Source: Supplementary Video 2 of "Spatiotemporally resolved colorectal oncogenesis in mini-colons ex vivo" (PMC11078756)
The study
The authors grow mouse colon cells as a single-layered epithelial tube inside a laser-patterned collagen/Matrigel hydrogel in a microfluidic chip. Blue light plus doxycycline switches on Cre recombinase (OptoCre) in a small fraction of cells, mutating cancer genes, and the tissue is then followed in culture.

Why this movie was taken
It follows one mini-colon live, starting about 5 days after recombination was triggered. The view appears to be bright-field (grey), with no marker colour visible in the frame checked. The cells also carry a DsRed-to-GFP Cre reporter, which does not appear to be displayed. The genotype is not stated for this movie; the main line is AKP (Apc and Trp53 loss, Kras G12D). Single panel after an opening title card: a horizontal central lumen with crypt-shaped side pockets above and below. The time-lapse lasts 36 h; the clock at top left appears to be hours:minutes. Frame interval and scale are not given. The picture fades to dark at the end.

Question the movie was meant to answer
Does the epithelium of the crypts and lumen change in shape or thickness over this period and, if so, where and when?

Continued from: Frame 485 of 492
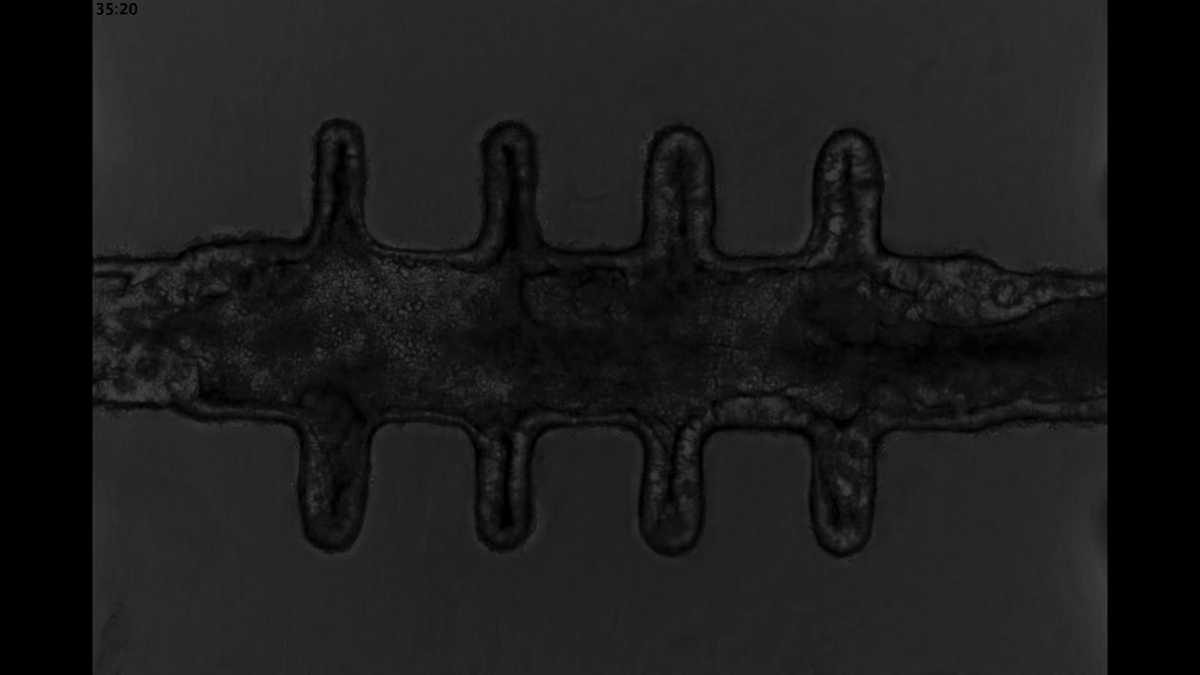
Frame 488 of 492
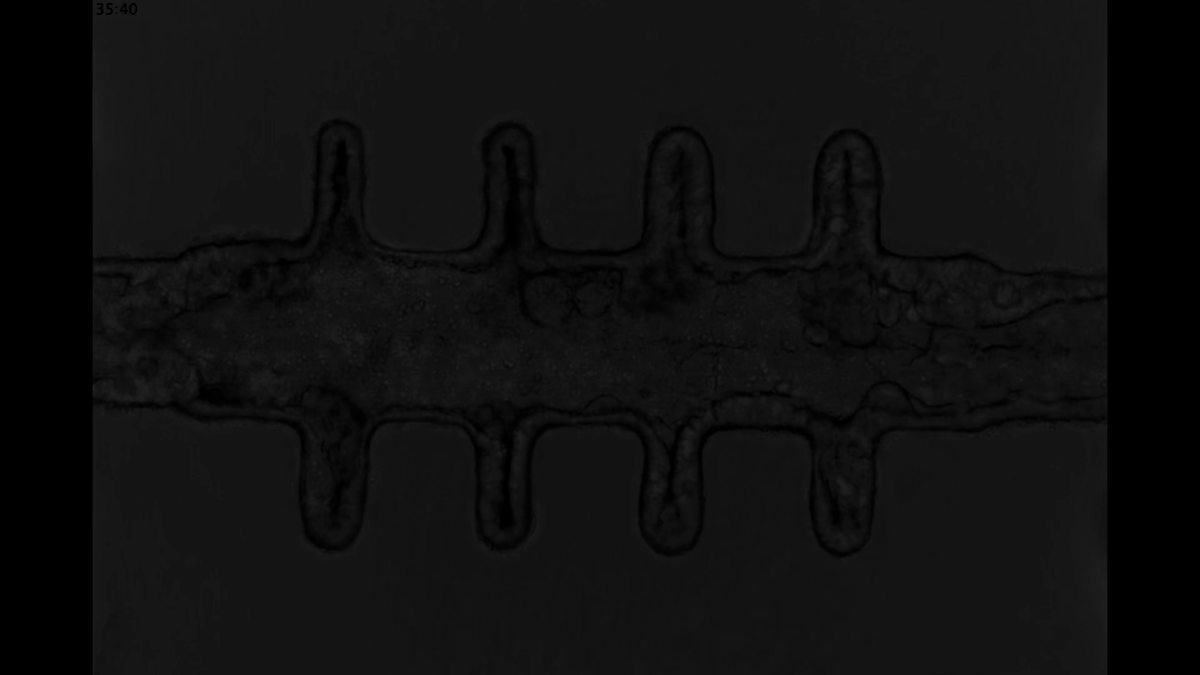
The mini-colon loses most of the remaining shed-cell band from its main lumen between 35:20 and 35:40, in sequence: the stretch along the crypts clears by 35:30 while the lumen beyond the last crypts stays dark, and that end clears by 35:40. It goes from much darker than the gel to nearly matching it, a relative change the fade cannot explain, since the crypt lumens stay dark. Flow in the same direction as at about 31:00, perhaps a deliberate flush, probably carried the debris out. Dark material persists in the crypt lumens, as expected of blind pockets, and in patches such as the mouth of the third upper crypt.

The clearing exposes epithelium that debris had masked. Rounded lobes protrude into the lumen from below the fourth upper crypt toward the neighbouring lesion, two lie side by side between the second and third upper crypts, and the bulge from the fourth lower crypt's lip stands out as a smooth, thin-edged blister on the tube wall beside it. Twenty minutes is too short for growth, so these arose earlier. Crowded mutant cells or cysts could form them; the blister's thin edge suggests fluid. I therefore probably underestimated luminal growth here, although the thin tube wall elsewhere stays even.

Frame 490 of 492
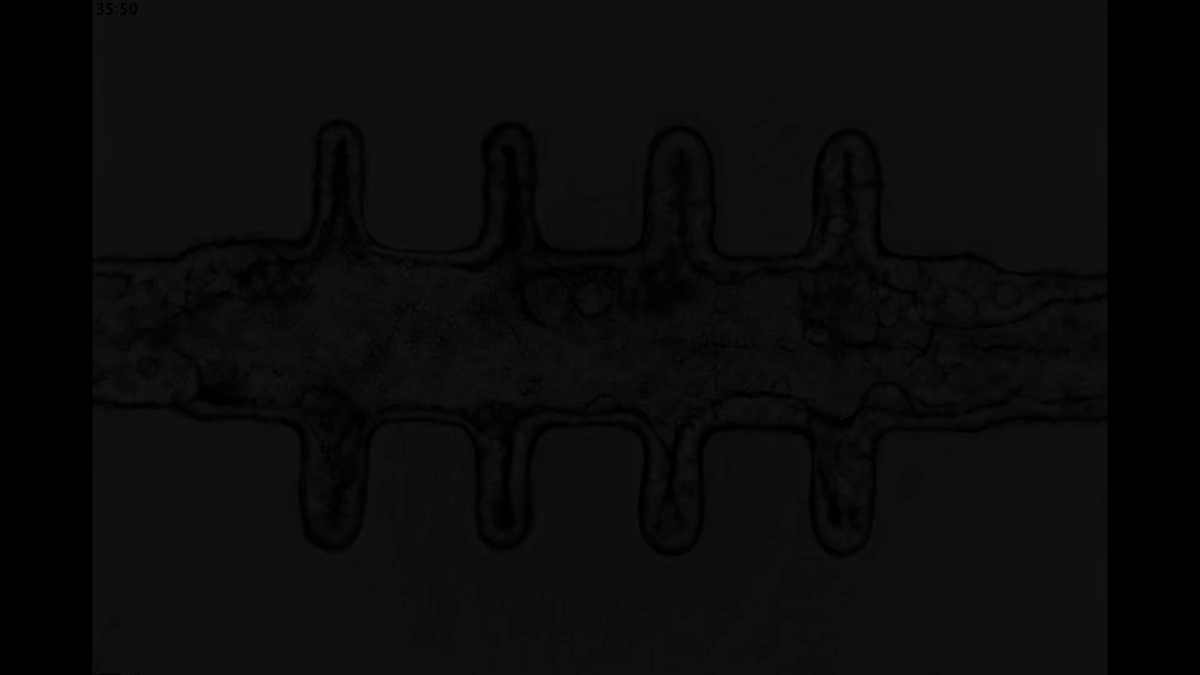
The mini-colon does not measurably change shape between 35:40 and 35:50: the crypts, outer lesions, low dome and thin tube wall keep their outlines. Debris does not refill the cleared lumen, so the flush was a lasting removal at least over this step, while dark material stays lodged in crypts and against the two left lesions.

With the lumen clear, the cleft left between those two lesions is confirmed as only a narrow, debris-marked gap. Mutant cell crowding, cysts or folding could have built this constriction, which probably helped trap shed cells earlier.

Between the second and third upper crypts, one rounded body gains a sharper rim and brighter centre without clearly enlarging. A fluid-filled cyst or swollen cell would look like this, but a slight focus shift could explain the single-step change.

Over the 36 h, thickening therefore remains focal, in tube lesions and some crypts, whereas crypt narrowing is nearly general. Proliferation as the cause of the thickening remains inferred.

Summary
The mini-colon is a gel-supported tube of colon epithelium in which cell production should match shedding. Mutations in a few cells probably tip that balance, but no reporter identifies them here. By 01:20 a low dome, thickened tube stretches and crowded crypts already exist, so remodelling began before filming. From soon after 02:00 to about 12:40 nearly all crypts narrow without shortening, by up to a third, and the tube by about 8%; the dome peaks as its large round compartment collapses between 07:50 and 09:20. By 18:50 the lesions flanking the crypt array are bulkier and full of rounded compartments, and the dome is lower; their growth then slows but continues to about 30:50. From about 19:30 a bulge forms at the first lower crypt's mouth, and by 22:10 another at the fourth's, whose shaft then fills with granular tissue; the first's outline is lost for about an hour, then returns. Shed cells and debris accumulate, faster from about 04:00. They clear abruptly from part of the tube at 30:50–31:20, then from most of it at 35:20–35:40, probably by flow, exposing lobes that debris had masked.

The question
The movie answers this partly. The epithelium thickens focally. The lesion beyond the last upper crypt more than doubles in depth between 02:00 and 18:50 and gains about another fifth by 30:50; the two lesions before the first crypts close over half the gap between them by 18:50 and most of it by 30:50. The dome ends as a low plaque more than twice as deep as the thin wall, and the fourth lower crypt crowds mainly after 18:50. Compare frames 145 (about 02:20), 315 (18:50) and 439 (30:50). Frame 490 (35:50) shows luminal lobes with most debris gone. Most tube wall between crypts stays thin. The movie cannot give onset, because lesions precede filming, or show that mutant proliferation causes the thickening: bright-field does not separate added cells from cysts, folds or trapped debris, and no unrecombined control is shown.

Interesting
1. Rounded compartments fill the outer lesions, and the largest near the last upper crypt keeps widening to 30:50, whereas the dome's collapses by 09:20. Mutant epithelium may enclose secreting cysts, so lesion size would overstate cell number. The tumour in the study's 9-day movie is also packed with rounded compartments. I am moderately confident that fluid contributes. Membrane and nuclear labels in confocal stacks, plus a fluid-secretion inhibitor, would test this.

2. Crypts narrow as their gel-facing outlines move inward: the first two upper ones by 30% or more, the lower ones by about 14–26%, the crowded third upper one least, by about 9%. In the 9-day movie, with a single tumour in view, all eight crypts also narrow, by 13–18%, so this is probably a general mechanical response rather than a local effect of mutant clones. Contraction or lumen deflation could explain it, and packed contents may resist it. The narrowing is clear; the cause is uncertain. Myosin inhibition, controlled lumen pressure and gel-embedded beads would separate these.

3. The third upper crypt, packed with bodies at 01:20 and 18:50, shows a clearer slit-like lumen by 34:30. Some crypts may expel or clear crowded cells, so early crowding need not become a tumour. I have low to moderate confidence, since focus could contribute. Tracking the GFP reporter with a cell-death dye would show whether mutant clones are lost.

